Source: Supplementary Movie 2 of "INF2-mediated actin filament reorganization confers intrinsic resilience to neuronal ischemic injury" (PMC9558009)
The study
The authors expose cultured rat hippocampal neurons to oxygen and glucose deprivation or to NMDA, which strongly activates NMDA-type glutamate receptors, and also study stroke in mice. They ask how filamentous actin (F-actin) in neurons responds and what controls it.

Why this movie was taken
It is part of the live imaging of F-actin around NMDA addition. Hippocampal neurons kept in culture for three weeks were labeled with SiR-actin, a far-red small-molecule dye for F-actin, shown in grayscale (brighter means more signal). There is one panel with several neurons in view. NMDA is added to the culture during the recording; the on-screen label "NMDA" marks its addition. Spinning disk confocal with super-resolution module, 60X water objective; images denoised and deconvolved. One frame every 30 s, 62 frames; the printed clock (min:sec) runs from 00:00 to 30:30. No scale bar is visible in the frames supplied.

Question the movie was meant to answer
Does the distribution of F-actin in the neurons change after NMDA is added, and if so, where and when?

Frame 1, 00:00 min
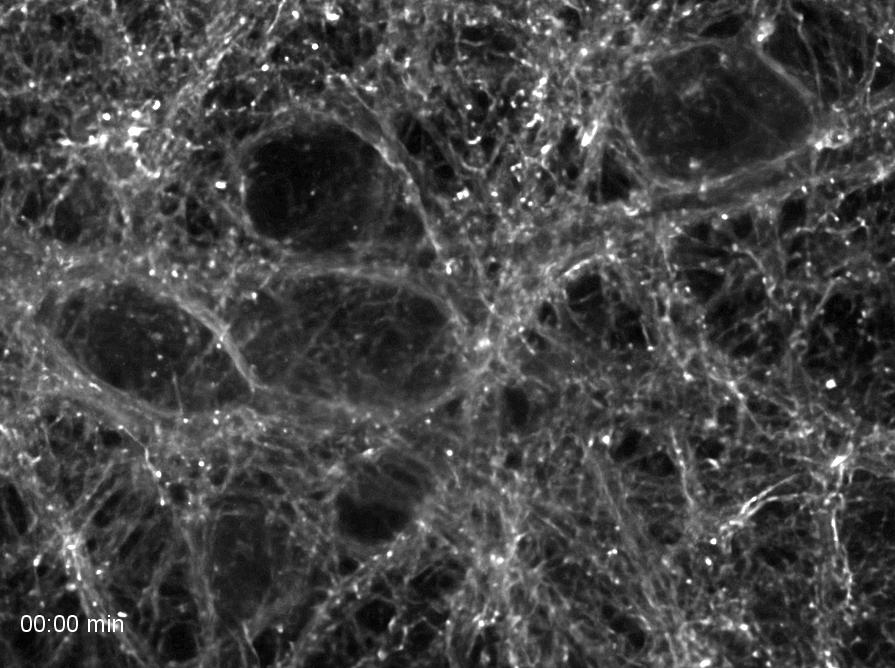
These cultured hippocampal neurons keep most of their F-actin outside the cell bodies at rest. Several somata, including the neighbouring group in the close-up, have dim interiors with only sparse specks and a few faint filaments, while SiR-actin is stronger along their margins, in the cell cortex and in processes running over or beside them. Around them, dendrites, axons and probably some glial processes form a dense F-actin meshwork studded with bright puncta. Many of these puncta are probably dendritic spines, which in mature neurons hold the richest, fastest-turning-over actin, although without a synaptic marker some could be axonal or glial.

Actin filaments normally assemble and disassemble continuously, their balance set by nucleators such as formins and Arp2/3 and by severing proteins such as cofilin. That balance is calcium-sensitive, and NMDA receptors admit calcium: brief synaptic activation remodels spines, whereas sustained activation, as in ischemia, is excitotoxic. Adding NMDA to the bath will activate receptors across the whole cell, testing whether F-actin is lost, gained or redistributed between spines, dendrites and soma.

The "NMDA" label is absent, so this is the untreated baseline: the somata are intact, with smooth outlines and no obvious swelling or beading of neurites. Because SiR-actin reports bound filaments and can itself stabilize them, later brightness changes will be only an approximate measure of F-actin amount.

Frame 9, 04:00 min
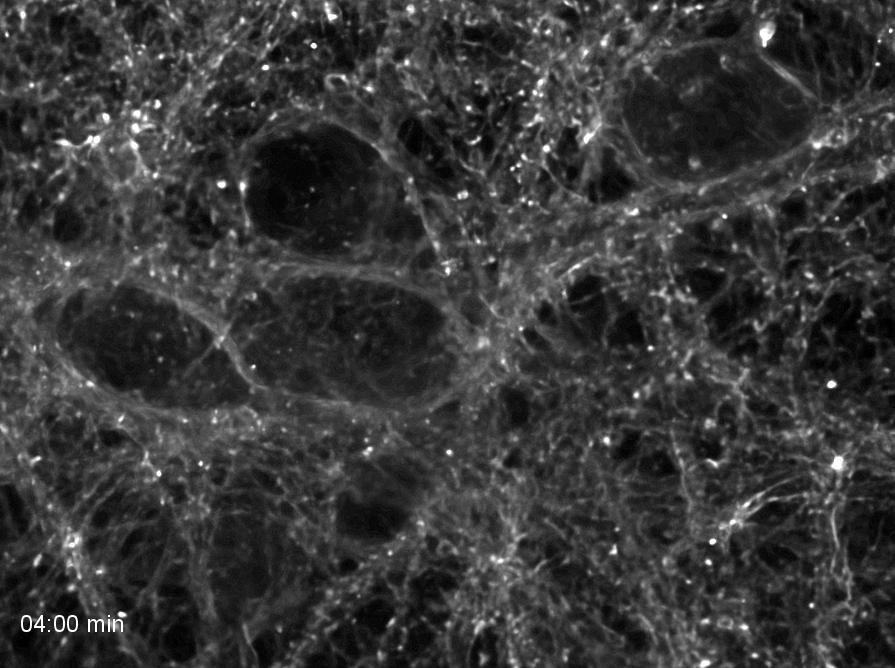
The neurons are still untreated, with no "NMDA" label, so this interval shows ordinary actin turnover. The somata keep their size, smooth outlines and dim interiors. Their small specks shift, but no filament network builds up inside. The thick dendrite beside the upper-right soma also stays in place without beading.

The remodelling is in the surrounding meshwork. Beneath that dendrite, fine processes crossing the open gaps change position and angle within minutes, and many small puncta change shape or brightness. This probably reflects motile filopodia, spines or fine glial processes, driven by filament growth and disassembly. A focus beside the upper-right soma becomes brighter and larger, and another in the lower-right neuropil contracts into a more compact spot, perhaps through local actin assembly or folding of a process.

The whole field dims by nearly a fifth in four minutes, with soma interiors and neuropil falling in about the same proportion. Bleaching explains such an even loss better than actin disassembly, which should affect some compartments more than others. A response to NMDA would have to exceed this background motion and go against the steady dimming, or change the balance between soma and neuropil.

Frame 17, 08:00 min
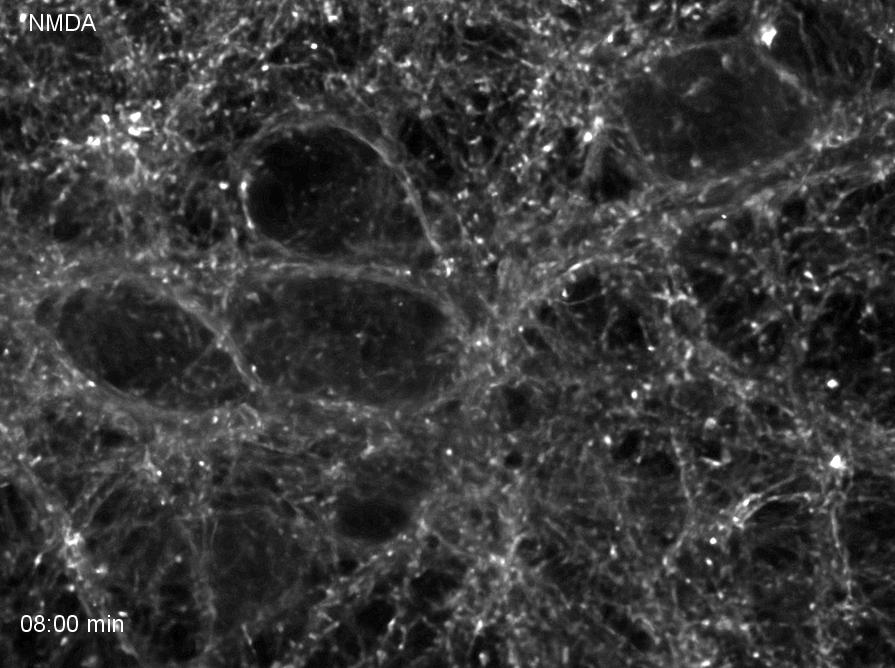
NMDA reaches the neurons at about 05:00, when the label appears, but over the first three minutes their F-actin shows no clear redistribution. The somata keep their size and dim interiors, with scattered specks and no new filament network, and soma and neuropil keep nearly the same balance as before. Bright puncta remain abundant in the neuropil, so any spines among them have not lost their F-actin wholesale, and the thick dendrite beside the upper-right soma is not beaded.

Fine processes beneath that dendrite keep bending and shifting, much as before NMDA. The steady dimming of the baseline stops, and F-actin along the left margin of the upper-left soma brightens by about 15% into a longer bright stretch. The margin could be early cortical assembly, but part of this stretch was already growing before NMDA, and a neighbouring process or small focus shift could also explain it. The halted dimming could be slow F-actin gain offsetting bleaching, or fresh medium.

NMDA receptors open within milliseconds to seconds, so calcium is probably already raised, though it is not measured here. Large-scale actin reorganization would need slower steps, such as calcium-dependent control of severing proteins and nucleators. A lag is therefore plausible, and this interval does not yet reveal a clear response.

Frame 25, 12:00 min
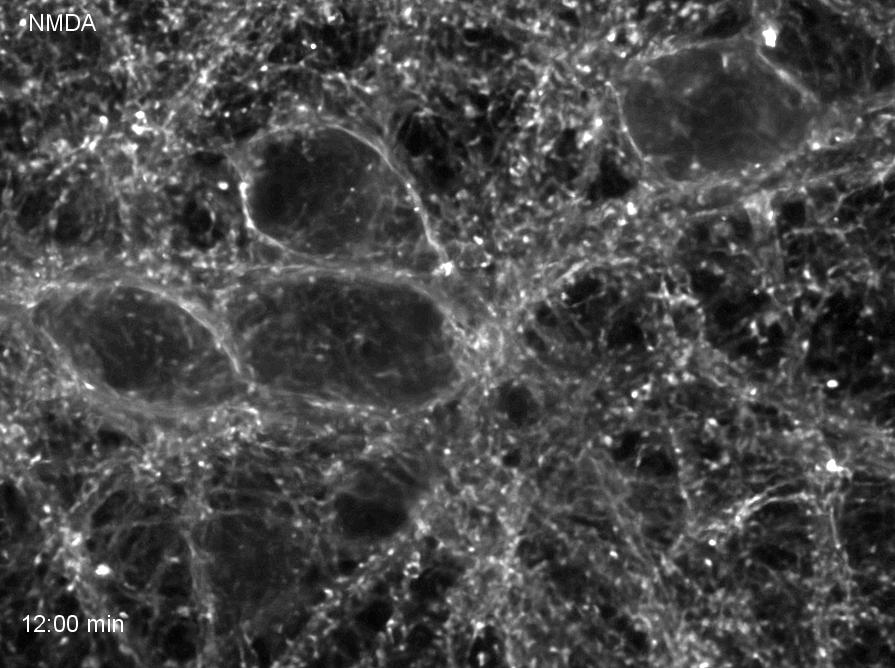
The neurons show their first F-actin response to NMDA at the soma cortex, with the interiors following. Rims of the upper-left soma begin to brighten at about 08:30 to 09:30, some four minutes after NMDA, and gain about half by 12:00; the upper-right soma's rim also becomes sharper and more continuous. The interiors rise mainly after 11:00, with fine filaments and a faint haze in several somata, so that by 12:00 they are between about 30% and twofold brighter than at 08:00. Soma outlines are otherwise stable, without obvious swelling.

The neuropil also brightens, by about a fifth, and its puncta remain plentiful; the bright cluster left of the upper-left soma changes shape but is not lost. Some of the gain is therefore shared by the whole field, but the somata gain more, so F-actin begins to shift toward them. Spines show no general actin loss, and the thick dendrite is still unbeaded.

Sustained calcium entry could be promoting filament assembly in the soma. In other mammalian cells, calcium activates the formin INF2 to build actin at the endoplasmic reticulum within seconds, while cortical actin falls, and the response reverses within minutes (PMC5140269). The slower onset and strengthening cortex here differ from that pattern. A small focus shift could also sharpen rims and reveal filaments, so this is a tentative onset.

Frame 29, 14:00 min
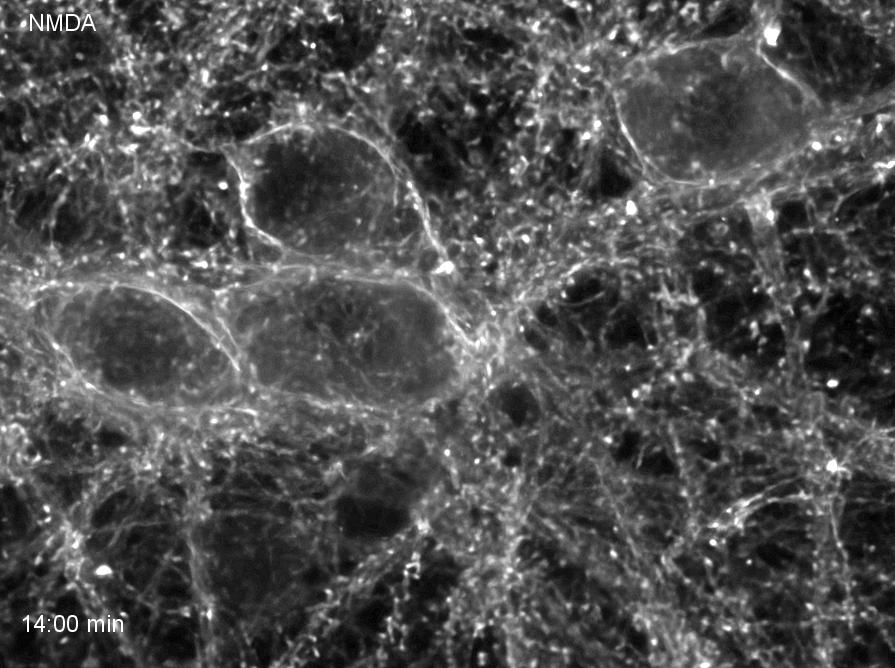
The neurons now build up F-actin inside their cell bodies, so the tentative onset has persisted and grown. By about nine minutes after NMDA, haze and fine filaments have increased step by step in all four large somata: the central one gains about 65% in these two minutes and the others about 35 to 40%. In the upper-left soma the gain is strongest in the right and lower cytoplasm, while a rounded region, probably the nucleus, stays darker. In the central soma, curved filaments appear around 13:00 to 13:30, perhaps skirting the nucleus. Rims also strengthen, and two separate rims become visible where the left and central somata meet, without obvious swelling.

The surrounding neuropil brightens by only about a tenth and puncta remain abundant, so spines have not clearly lost their actin and a general staining increase cannot account for the soma gain. Below the upper-right soma, a dendrite shaft also fills in gradually. A focus drift may contribute, since some neurites also sharpen, but a steady rise across several somata favours real assembly.

Sustained calcium entry is probably shifting the balance toward formin-driven polymerization in the cytoplasm. INF2 is a candidate; recruitment of filaments from the cortex is less likely, because the cortex gains F-actin at the same time.

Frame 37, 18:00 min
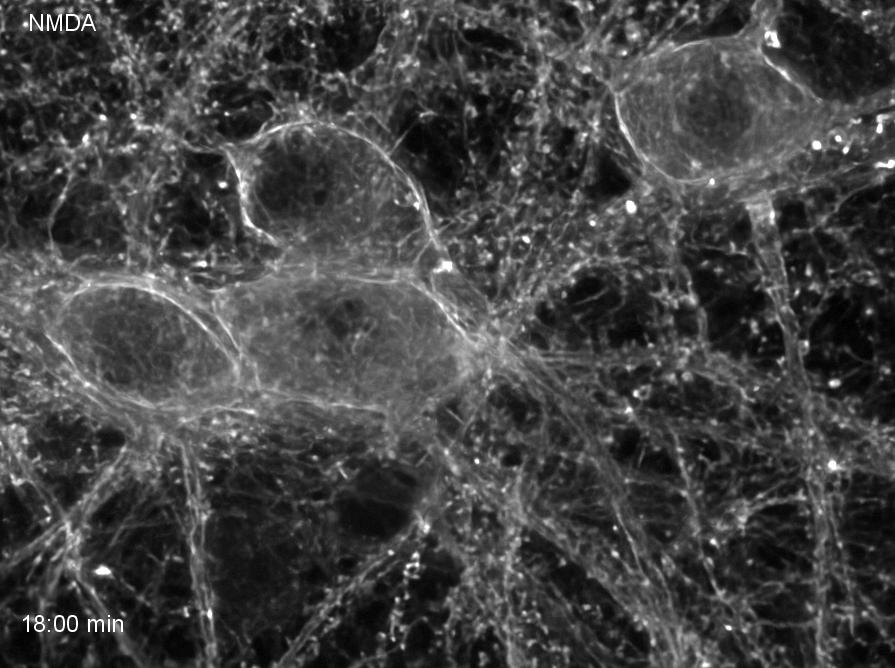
The neurons bring their steep somatic F-actin rise to a plateau. The four large somata gain another 8 to 13% between 14:00 and 15:00, reaching two to three times their level at 08:00, then change little up to 18:00, except for a slow further gain in the central one. A fine mesh fills the central soma; filaments in the upper-right soma curve around a darker centre, probably the nucleus; and in the upper-left soma F-actin occupies the cytoplasm around a smaller, rounder dark region.

The abrupt change between 15:00 and 15:30 is not a biological step: within one frame the neuropil drops by about 17%, the thick oblique dendrite largely disappears and a fan of processes appears at the central soma's right pole, while soma interiors stay level. The plane of focus has almost certainly shifted. The shaft below the upper-right soma was already filling with lengthwise filaments, so that gain is more credible than the fan. Puncta then decline modestly, by about a tenth between 15:30 and 18:00, possibly the start of actin loss from spines. Shafts remain unbeaded.

After 15:30 the F-actin also becomes strikingly still: fine processes and mesh hold nearly the same pattern over two minutes, where before they rearranged. Stabilized filaments, loss of motility or ATP shortage could cause this, but a less mobile plane of view is an alternative.

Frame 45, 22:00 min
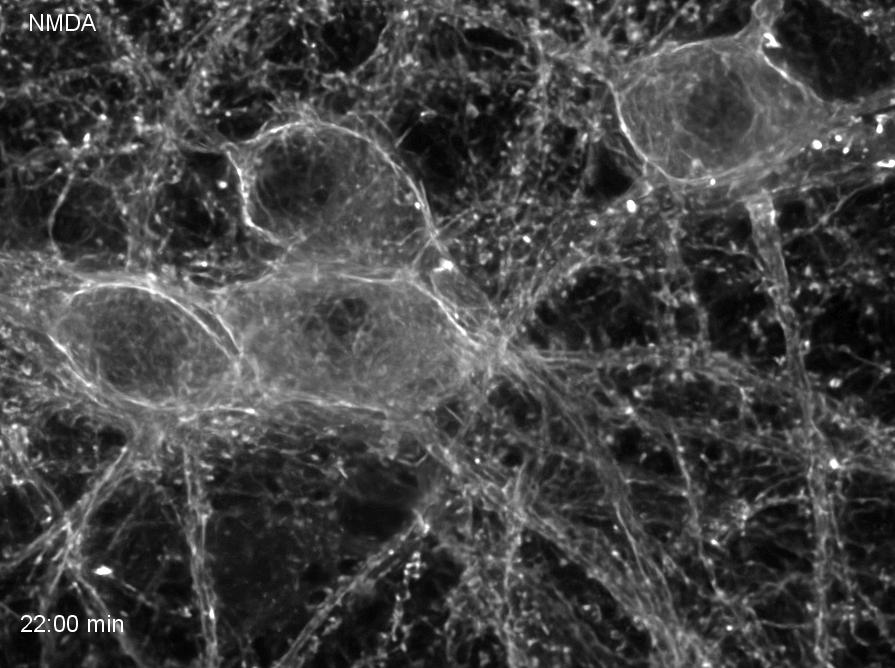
The neurons now hold and slowly add to the somatic F-actin network rather than building it rapidly, so by about 17 minutes after NMDA the response looks like a sustained state, not a brief pulse. The mesh persists in all four large somata. The central soma gains about another 10%, the left and upper-right ones 6 to 7%, and the upper-left one almost nothing, while the neuropil stays level. Filaments in the upper-right soma curve around the probable nucleus and along the right cytoplasm. In the upper-left soma, fine strands cross the dark region; they probably lie above or below the nucleus, though actin inside it cannot be excluded.

Lengthwise filaments stay prominent in dendrite shafts and in the fan from the central soma. The number of puncta is nearly unchanged, apart from slight further fading in the upper-left neuropil, so loss from any spines among them is at most partial. Somata and shafts show no obvious swelling or beading.

The network and neuropil also move very little: most of the F-actin pattern at 22:00 can be matched to that at 18:00, unlike the shifting meshwork before NMDA. Assembly, probably formin-driven, thus slightly exceeds disassembly while remodelling is slow, which fits stabilized or bundled filaments, with SiR-actin itself a possible contributor.

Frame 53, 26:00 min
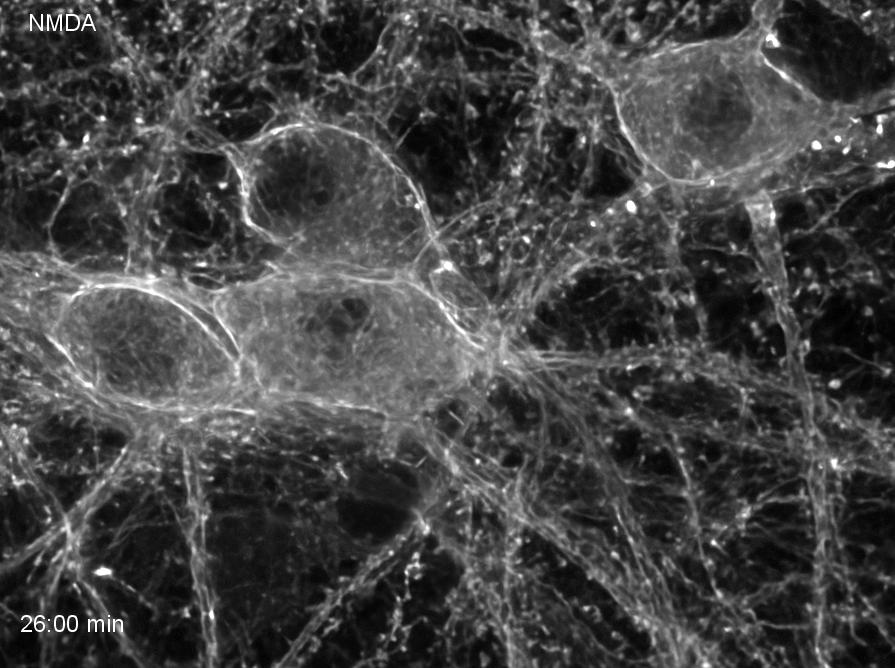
The neurons maintain their reorganized F-actin, with no new phase of assembly or loss. By about 21 minutes after NMDA, all four large somata still hold a filament mesh, and dendrite shafts and the central soma's fan keep their lengthwise filaments. The left, central and upper-right somata still gain 7 to 8% over this interval while the neuropil stays level, so slow accumulation of somatic F-actin continues. This fits assembly slightly ahead of disassembly, or filaments stabilized by bundling or by SiR-actin.

The pattern stays almost still, and changes are local. The paired rims of the left and central somata, already separated by a narrow dark cleft, grow somewhat brighter, as expected if cortical F-actin is still strengthening where the two cells meet. Filaments in the upper-right soma look more granular at 26:00 itself, but the frames just before it keep aligned filaments, so this could be a brief fluctuation or focus change rather than breakdown.

Many neuropil puncta persist, and their number is steady, so F-actin loss from any spines among them remains partial. Somata are not obviously swollen and shafts are not beaded, so the somatic network has persisted without visible structural collapse.

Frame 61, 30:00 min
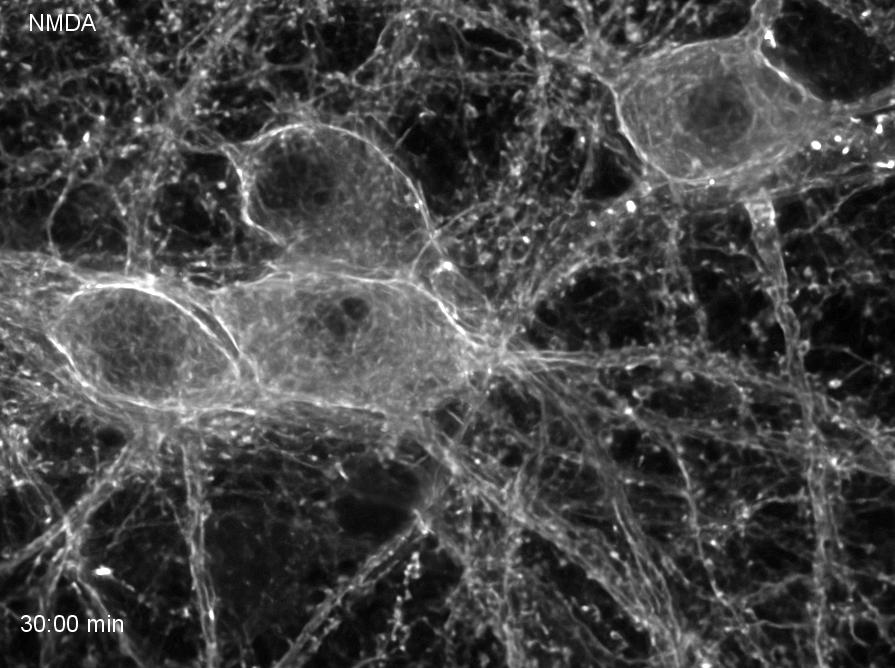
The neurons keep their somatic F-actin network to nearly the end of the recording, about 25 minutes after NMDA arrived, with only slow further gain. The four large somata add about 4 to 7% while the neuropil stays level, so the balance continues to move toward cell bodies. In the upper-right soma, curved filaments are again aligned around the probable nucleus within half a minute of 26:00 and remain so to 30:00; the granular look at 26:00 was therefore momentary and not the start of network breakdown.

The central soma's mesh stays dense around its small dark areas, and the cleft beside the left soma persists, favouring two separate cortices. Dendrite shafts keep their lengthwise filaments without beading. Some upper-left neuropil puncta fade further, but many remain elsewhere. The overall pattern is still almost static, so actin remodelling remains slow across somata and neurites.

Overall, NMDA is followed, after a lag of several minutes, by lasting F-actin gain in somata and at least some shafts, with at most partial loss of puncta in view. Without an untreated control or calcium and formin measurements, this movie cannot establish the mechanism.

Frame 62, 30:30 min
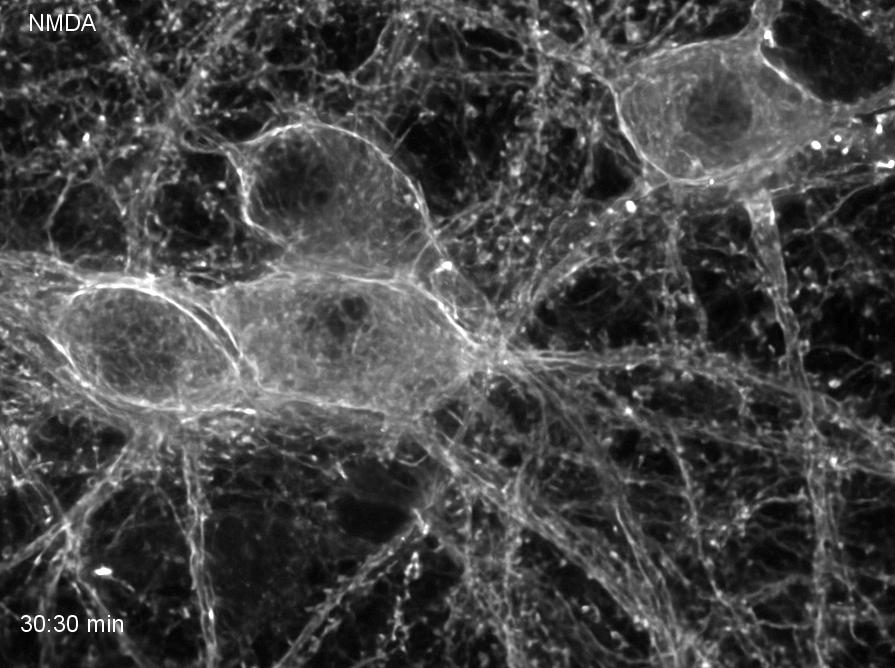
The neurons end the recording with their somatic F-actin network still in place, and nothing in this last half minute goes beyond frame-to-frame variation. All four large somata keep their mesh and strong cortical rims. The central soma retains the same cluster of small dark areas, which may be organelles or part of the nuclear region that exclude filaments, and its cleft beside the left soma. Dendrite shafts remain unbeaded, and many neuropil puncta persist.

In the upper-right soma, the curved filaments around the probable nucleus are essentially as aligned as half a minute earlier. Small differences in how long or patchy single filaments look are best read as fluctuation, from turnover or small focus changes, rather than as bundling or breakdown.

The NMDA label is still present and no washout is shown, so the movie shows that the somatic F-actin lasts about 25 minutes after NMDA but not whether it is reversible, protective or a step toward death.

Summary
Neurons continually assemble and disassemble actin filaments, and calcium entering through NMDA receptors can shift that balance. Before NMDA (00:00 to 05:00), SiR-actin was mostly in neuropil puncta, fine processes and soma margins, soma interiors were dim, and the whole field dimmed evenly by about a fifth, probably by bleaching. NMDA arrived at about 05:00, and no clear redistribution followed by 08:00. Soma rims brightened from about 08:30 to 09:30, and interiors rose fastest between about 11:00 and 14:00. By 15:00 four large somata held two to three times their 08:00 signal, while the neuropil had gained about 40%. The somata then changed slowly, three of them gaining another fifth to a third by 30:00, without obvious swelling or beading.

Between 15:00 and 15:30 the view almost certainly shifted focus: the neuropil dropped in one frame, a thick oblique dendrite was lost from view and other processes appeared. Soma interiors stayed level, so their gain does not depend on this step. From 15:30 the F-actin pattern became nearly still. Calcium-driven formin assembly, perhaps through INF2, is plausible but was not tested here.

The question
Largely answered for cell bodies, partly for dendrites and spines. After NMDA, F-actin rises first in soma cortices, about four minutes after addition, then in interiors, steeply at six to nine minutes, and persists for about 25 minutes. Comparing 08:00 with 15:00, both before the focus shift, shows this best, and the gain in four somata makes it the strongest result. Filaments in one shaft fill in gradually before the shift, but the fan of processes appears with it, and loss of puncta is only modest in this crowded field.

The paper's companion movie, a single Lifeact-expressing neuron given NMDA at 05:00, settles part of this: its bright dendritic puncta collapse mainly between about 13:00 and 15:30 and its shafts become filamentous while its dendrites stay in view. Redistribution from spines to shafts is therefore real in that neuron, at eight to ten minutes. Neither movie has a vehicle control, so they cannot prove that NMDA caused the change.

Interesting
1. The somata reorganize nearly together after a lag, and the companion neuron also switches after a lag. This could mean a calcium threshold or a slow downstream step. In other cells INF2-driven actin assembly starts within seconds of calcium entry, costs cortical actin and reverses within minutes (PMC5140269), whereas here it is slow, lasting and accompanied by a stronger cortex. Confidence in the lag is high, in its cause low. Test with calcium imaging, fast z-stacks, INF2 knockdown and NMDA-receptor blockers.

2. F-actin becomes nearly static after 15:30: the pattern four minutes apart correlates at about 0.9, against 0.75 to 0.79 before. Stabilized filaments, blocked turnover or ATP shortage could do this, but it coincides with the focus shift and SiR-actin can stabilize filaments. Confidence is moderate. Test with photobleaching recovery of actin before and after NMDA at a fixed plane.

3. A small dark profile and a larger dim one below the central soma gain no comparable mesh through 30:30. They could be less responsive neurons, glial cells, cells out of plane, or, for the small one, merely a gap. Confidence that they stay dark is high, but their identity is unknown. Test with neuronal, glial and nuclear markers and volume imaging.

4. Short, straight, needle-like segments lie just beneath the central soma from 18:00. They could be filament bundles, filopodia or, less likely, cofilin-actin rods, which form in neurites under excitotoxic or energy stress but stain weakly or not at all with phalloidin (PMC8534876), so SiR-actin may miss them too. Confidence is low. Test with cofilin staining and live cofilin imaging alongside a different actin probe.

